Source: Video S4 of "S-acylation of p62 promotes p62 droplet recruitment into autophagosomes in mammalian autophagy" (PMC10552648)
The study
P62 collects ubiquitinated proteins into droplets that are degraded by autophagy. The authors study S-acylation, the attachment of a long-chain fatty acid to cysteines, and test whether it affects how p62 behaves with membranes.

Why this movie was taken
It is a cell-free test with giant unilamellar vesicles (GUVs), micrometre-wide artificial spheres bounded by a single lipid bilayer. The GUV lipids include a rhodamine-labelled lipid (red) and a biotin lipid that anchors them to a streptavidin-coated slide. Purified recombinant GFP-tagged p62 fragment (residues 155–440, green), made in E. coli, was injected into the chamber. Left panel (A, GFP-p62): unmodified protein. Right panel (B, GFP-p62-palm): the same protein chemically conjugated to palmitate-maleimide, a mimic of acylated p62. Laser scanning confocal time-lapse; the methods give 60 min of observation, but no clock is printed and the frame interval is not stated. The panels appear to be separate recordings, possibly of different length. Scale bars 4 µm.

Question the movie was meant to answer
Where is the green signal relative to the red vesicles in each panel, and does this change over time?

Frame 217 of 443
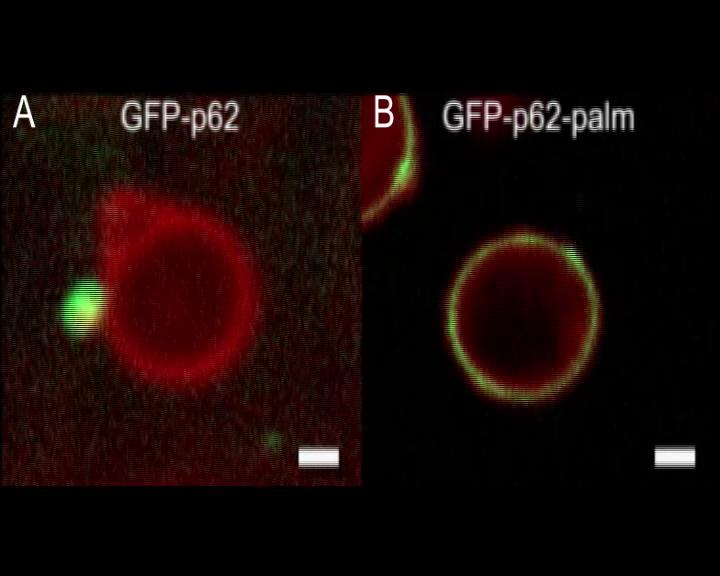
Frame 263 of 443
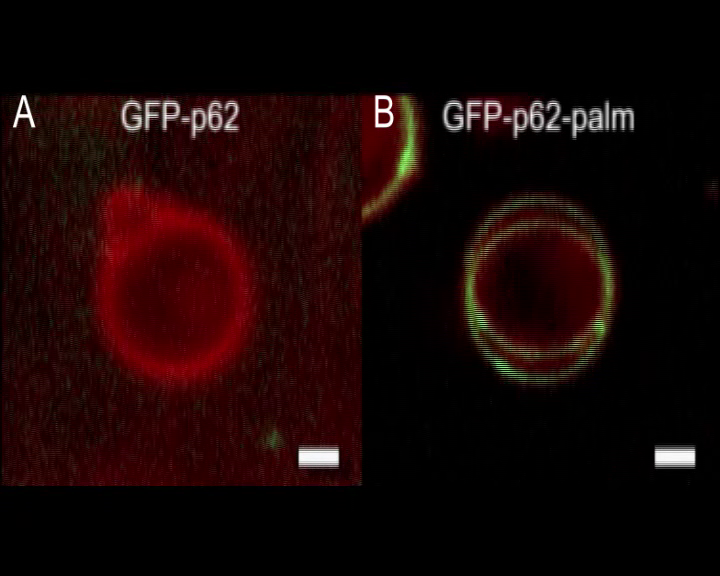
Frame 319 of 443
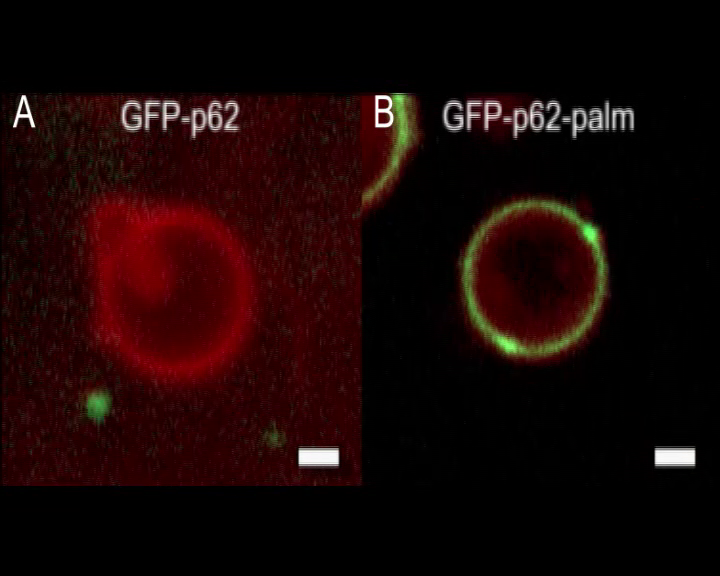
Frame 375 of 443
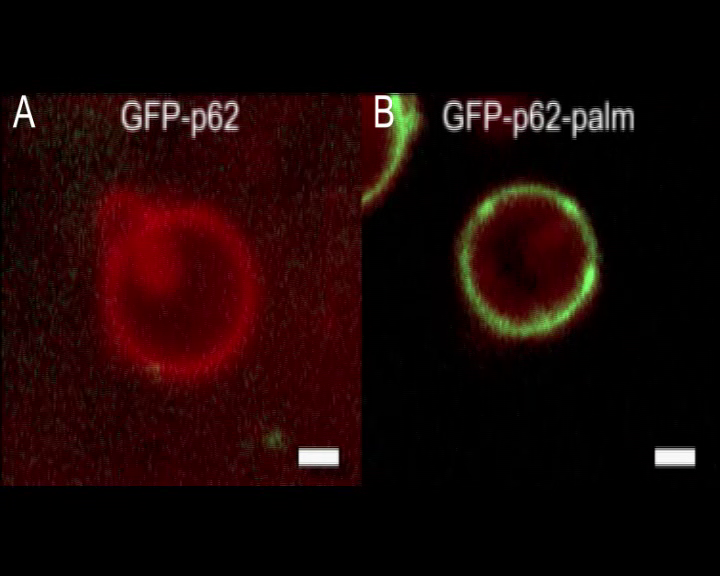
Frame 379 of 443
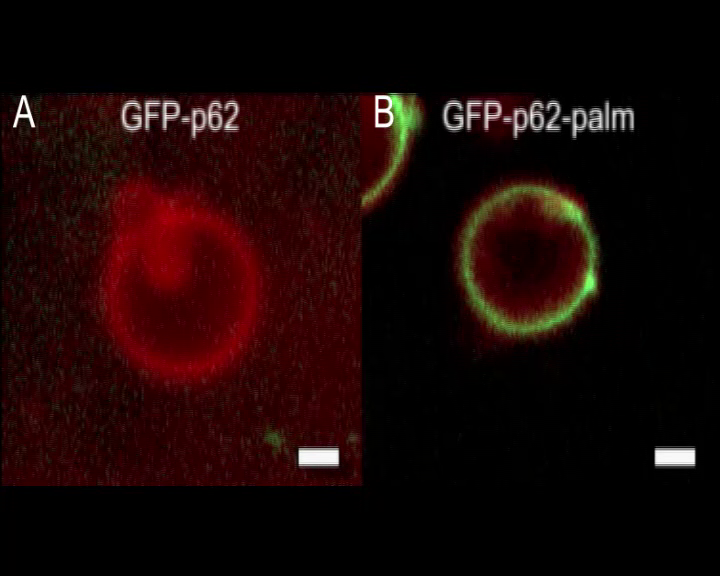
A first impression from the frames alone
Coat brightening nearly matches the loss of membrane area, as if fixed p62-palm were concentrated on a shrinking bilayer. Seen: with almost no free protein visible, rim GFP rises by about 45% while the outline falls from about 15.2 to 12.8 µm and rim rhodamine hardly changes. Calculation: a sphere with that diameter loss has about 1.4 times less area, so protein that stays while area is lost would rise about 1.4-fold in density. Inference: the bilayer may lose or fold away lipid while the anchored p62 stays. This could explain the late gain without new binding. A focal plane moving off the equator remains a strong rival, because the rhodamine rim broadens and lumen haze rises.

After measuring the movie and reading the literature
Coat brightening does not follow vesicle shrinkage
In the one vesicle filmed, the green protein coat brightens and the outline gets smaller, but part of the brightening comes before any size change and the two do not scale as they should if a fixed amount of protein were crowded onto a shrinking membrane.

The untested and adverse points come first. There is one shrinking vesicle in one recording and no z-stack, so its true size is unknown. My first explanation, drift of the whole focal plane, predicted that the neighbouring coated vesicle would blur. It did not: its rim stays about 0.95-1.0 µm wide while the main rim goes from 0.95 to 1.45 µm. Whatever changed, it changed in this vesicle.

What is seen is as the first reader said. The rim's GFP peak rises 1.33-fold from frames 217-228 to 431-443, the ridge diameter falls from 14.35 to 12.0 µm, and rhodamine peak hardly changes.

The proposed link, a fixed coat crowded by loss of area, fails in this vesicle. GFP gains 17% by frames 230-261, while diameter is constant. Once diameter falls, peak gains 17% against 31% apparent area loss, and the integral across the rim gains 1.8-fold. The fitted powers of radius are -0.9 and -4.0, not -2. The one neighbouring vesicle brightens about twofold with no blurring. Continued binding or docking is the simplest inference; coated particles touch the rim, but their contribution was not measured, and clipped black level may hide free protein.

Why the outline shrinks is unresolved. It begins when the vesicle jumps 3-4 µm sideways, and both flanks of the rim then widen in step with the falling radius. With a thin optical section, a sphere of about the original radius cut away from its equator fits the green profile far better than a smaller sphere at its equator. With a thicker section, a partly smaller sphere is allowed. An off-equator cut should also dim the rim, so density must have risen; uneven thickening leaves folding possible. I put a height or attachment change of this vesicle at about 0.5 and real partial shrinkage or folding at about 0.35.

In controls, one unmodified-protein vesicle does not clearly shrink over the same frames (68.0 to 67.1 px), and one peptide-palm vesicle keeps its radius. Each is a single, separate recording, so neither shows that palmitate matters.

The paper reports recruitment only. Figure 6A appears, by eye, to end near frame 264, before most of the size change; Figure S6 concerns peptide and conjugation. The nearest outside paper opened reports shrinkage of liposomes by melittin. The concentration account is not supported, and the "artefact" label for the size change is a judgement at about even odds.

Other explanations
1. Fixed p62 concentrated on shrinking bilayer (first reader). For: total peak gain 1.33 near 1.42. Against: timing, exponents, neighbour. About 0.1 as main cause of brightening.
2. Real partial shrinkage with folding or thickening, plus continued binding. For: neighbour stays sharp, so blur is specific to this vesicle; angle-dependent thickening; wide-PSF fits give 6.55 µm; peak rises rather than dims. Against: onset at the jump; thin-section fits give the original radius. About 0.35.
3. Vesicle-specific height or attachment change, with continued binding. As above. About 0.5.
4. Common stage focus drift. For: neighbour's edge retreats about 2 µm. Against: its rim does not widen and it does not step at the jump; the retreat may be lateral movement. About 0.1.
5. Detector gain or display change. For: main vesicle brightens abruptly at 229-230. Against: red steady, neighbour has no clear step. About 0.05 for the brightening.
6. Splice or compression. Frame 263 is a blend, but trends span about 180 frames. Not the main cause.
(1 and 5 concern the brightening; 2-4 the size.)

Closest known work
PMC10552648 (opened): the source; reports recruitment and shows it in Figure 6A; nothing on size or density scaling in the passages read.
PMC3705284 (opened, nearest outside paper): melittin causes "phased shrinkage" of giant liposomes with small bright surface particles and rapid size loss. Same: membrane-active polypeptide and shrinking giant vesicles. Differs: melittin, dark field, no labelled coat density.
PMC9864314 and PMC7317724 (search abstracts only): M1 deforming charged membranes; palmitoylated peptide partitioning in GUVs.
What is left as new: nothing established. An unreported late outline decrease in one p62-palm vesicle remains, cause unresolved. Six searches gave no report of p62-palm concentrating on a shrinking vesicle.

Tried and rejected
Scaling of GFP with 1/diameter squared: rejected. Common focus drift: the neighbour-width test came out against it. Small sphere at equator: poor fit to late green, after an inconclusive unshifted fit. Red-channel fits hit the search bound for offset and are not used for size. The thin-section GFP fit at 0.6 µm also reaches the offset bound (4.5 µm) late, so its 7.54 µm is not a precise radius. The neighbour's free circle fit is poorly constrained; only edge, width (radius fixed at 85 px) and brightness are used. Green fits before about frame 50 are invalid. Failed scripts: checks (rewritten); the scale-bar step of the mmc4 script, so its sizes are in pixels.

